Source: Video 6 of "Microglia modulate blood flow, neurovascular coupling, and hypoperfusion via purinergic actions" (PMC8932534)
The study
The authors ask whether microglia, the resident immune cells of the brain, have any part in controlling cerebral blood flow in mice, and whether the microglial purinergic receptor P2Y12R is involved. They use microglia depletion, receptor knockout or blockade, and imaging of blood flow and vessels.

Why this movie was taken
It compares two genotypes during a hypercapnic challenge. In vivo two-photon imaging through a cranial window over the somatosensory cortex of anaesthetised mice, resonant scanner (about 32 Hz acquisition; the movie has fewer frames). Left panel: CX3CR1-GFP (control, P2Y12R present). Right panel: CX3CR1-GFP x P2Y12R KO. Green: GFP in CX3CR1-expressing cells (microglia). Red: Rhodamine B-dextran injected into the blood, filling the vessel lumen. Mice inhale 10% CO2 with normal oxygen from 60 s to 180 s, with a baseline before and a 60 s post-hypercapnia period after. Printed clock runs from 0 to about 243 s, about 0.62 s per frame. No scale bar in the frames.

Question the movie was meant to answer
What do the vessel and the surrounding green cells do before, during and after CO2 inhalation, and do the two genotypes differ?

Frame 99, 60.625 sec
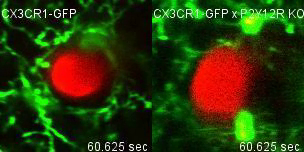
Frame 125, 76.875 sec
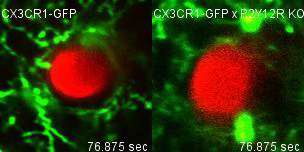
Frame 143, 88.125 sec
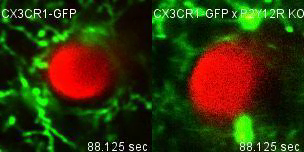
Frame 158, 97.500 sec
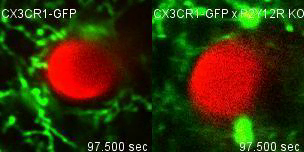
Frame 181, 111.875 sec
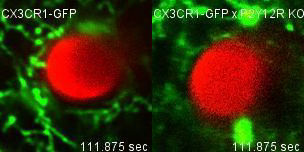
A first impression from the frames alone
Same schedule but different amplitude: the knockout vessel dilates less than half as much as the control and plateaus earlier. Seen: with CO2, the dextran-filled control lumen widens progressively to about 40-49% above its own baseline (earlier measurements). The KO reaches about 16-17% and is flat from about 118-124 s. Both hold until about 186 s and begin re-constricting together. Inference: the difference lies in how far mural tone falls, not in sensing the end of CO2. This could mean that P2Y12R-bearing microglia normally add a slow late component to the dilation. It could equally mean that the larger KO vessel started with less tone or is a different vessel type. Only one vessel per genotype is shown.

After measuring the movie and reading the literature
Vessel lacking P2Y12R widens less under CO2
When the mice breathe CO2, the one brain vessel shown without the microglial receptor P2Y12R widens less than the one control vessel, as the paper already reports for groups of vessels, and although it levels off slightly earlier by most measures, a single pair cannot say why.

The causal tests cannot be run here: there is one vessel per genotype, no matched sizes, no dilation ceiling and no acute receptor block. What follows is about that one pair.

The knockout vessel widens less than the control by 8 of 8 measures. By area at half-maximum the figures are 18% and 37%, with baseline scatter under 1%. Both respond on nearly the same schedule and begin to close near 191 s. 'Less than half' holds in only 3 of 8 measures; the ratio runs from 0.32 to 0.80. The knockout lumen is shaded on the right and blurred below, and a bright cell beneath it is pushed 5.5 pixels down while the red edge seems still, so some dilation is missed. Shading the control vessel artificially cut its half-maximum response from 38 to 31%, not to the knockout's 18%.

The earlier plateau is mixed. In its favour, the knockout falls further behind with time in 8 of 8 measures, and its curve runs 1 to 5 s ahead of a scaled control; simulated shading does not create this. Against it, the time to 90% is earlier by area (112 versus 123 s), reversed on the horizontal chord and equal on the best axis. A scaled control curve still explains 94 to 98% of the knockout course, and in 6 of 8 measures the deficit is clear already at 82 to 95 s. A missing late component is possible but not needed. A vessel close to its ceiling would also level off early, and this one rests larger, 64 against 48 pixels, if the panels share a scale.

The source paper reports the main point: these fields are in Fig. 5j, with eight vessels per genotype, 37% smaller dilation and P = 0.0104. It scores maximal dilation as percent of baseline; I found no resting diameters or knockout time courses. Fig. 6 concerns depleted mice and Table S1 human tissue. The nearest independent paper, PMC8421455, found a blunted CO2 flow response and raised basal perfusion in P2RY12 knockouts, which keeps lower resting tone in play.

One unreported detail is left: after CO2 the knockout lumen falls up to 9% below baseline while the control stays about 4% above. Nearby green signal is no darker then, so a deeper shadow is unlikely, but the loss is at one edge of one vessel.

Verdict: smaller amplitude confirmed and already published; timing shared; earlier levelling weakly supported; cause untested.

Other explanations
1. P2Y12R-bearing microglia add a slow late component (reader's idea). For: the ratio declines late in 8 of 8 measures; simulated shading does not produce an early plateau. Against: deficit already present at 82-95 s with its interval clear of 1 in 6 of 8 measures (not for the 65% threshold or horizontal chord); t90 order reverses on one axis and ties on another; depleted-mouse CBF appears slower and still rising late, a different shape (Fig. 5f, a check, but depletion and flow). A vessel nearing its ceiling would give the same shape. About 12%.
2. Larger resting size, lower tone or less reserve in this KO vessel, with or without a genotype cause. For: larger lumen; early levelling fits a ceiling; raised basal flow in P2RY12 knockouts in PMC8421455. Against: post-CO2 constriction below baseline shows only that some tone remains; the group difference holds in 8 and 8 vessels, though I found no resting diameters. About 45% that it contributes substantially (overlaps with the main explanation).
3. Measurement alone (right-edge shade, dim lower skirt, focus shift). For: KO bottom soma moves 5.5 px down while the measured lower edge is still. Against: simulated shade leaves the control at +31 to +33% at half-max, above KO +17.8%; focus and lower skirt were not simulated. About 8% that it explains all.
4. Venule. Up to 34% widening and re-constriction speak against (established knowledge), but no arterial marker. About 5%.

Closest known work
PMC8932534 (source; passages and figures opened): same vessels, same direction; reports the amplitude endpoint, not the time course.
PMC8421455 (Bisht 2021; passages opened), nearest independent paper: P2RY12 knockout raises basal perfusion and impairs the CO2 response by laser speckle. Same receptor and stimulus; flow rather than arteriole diameter.
PMC12454696 (2025 commentary; passages opened): P2Y12R knockout blunts whisker-evoked CBF; its hypercapnia wording is too unclear to use.
PMC11369082 (passages opened): brief 20% CO2 dilates penetrating arterioles, diameter from lumen area; the passages returned do not address microglia.
PMC4246596, PMC5354350: seen as search results only.
Left as new: nothing about amplitude; only, in one pair, the slightly earlier levelling and the post-CO2 undershoot, both unexplained.

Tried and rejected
Display scaling as cause of the smaller response: per-frame and fixed thresholds agree in direction. Splices: none obvious; largest frame differences at the fast re-constriction and frame 251. Right-edge shading as the whole cause: simulated, insufficient for amplitude at half-max and without effect on plateau time. My first view that the earlier plateau is purely an axis effect: withdrawn, since the late ratio declines in 8 of 8 measures. Tissue drift or a deeper shadow as cause of the undershoot: not supported. Video 7 as a repeat: no lumen label. Searches on resting diameter, KO time course and post-CO2 undershoot gave no clearly relevant paper.

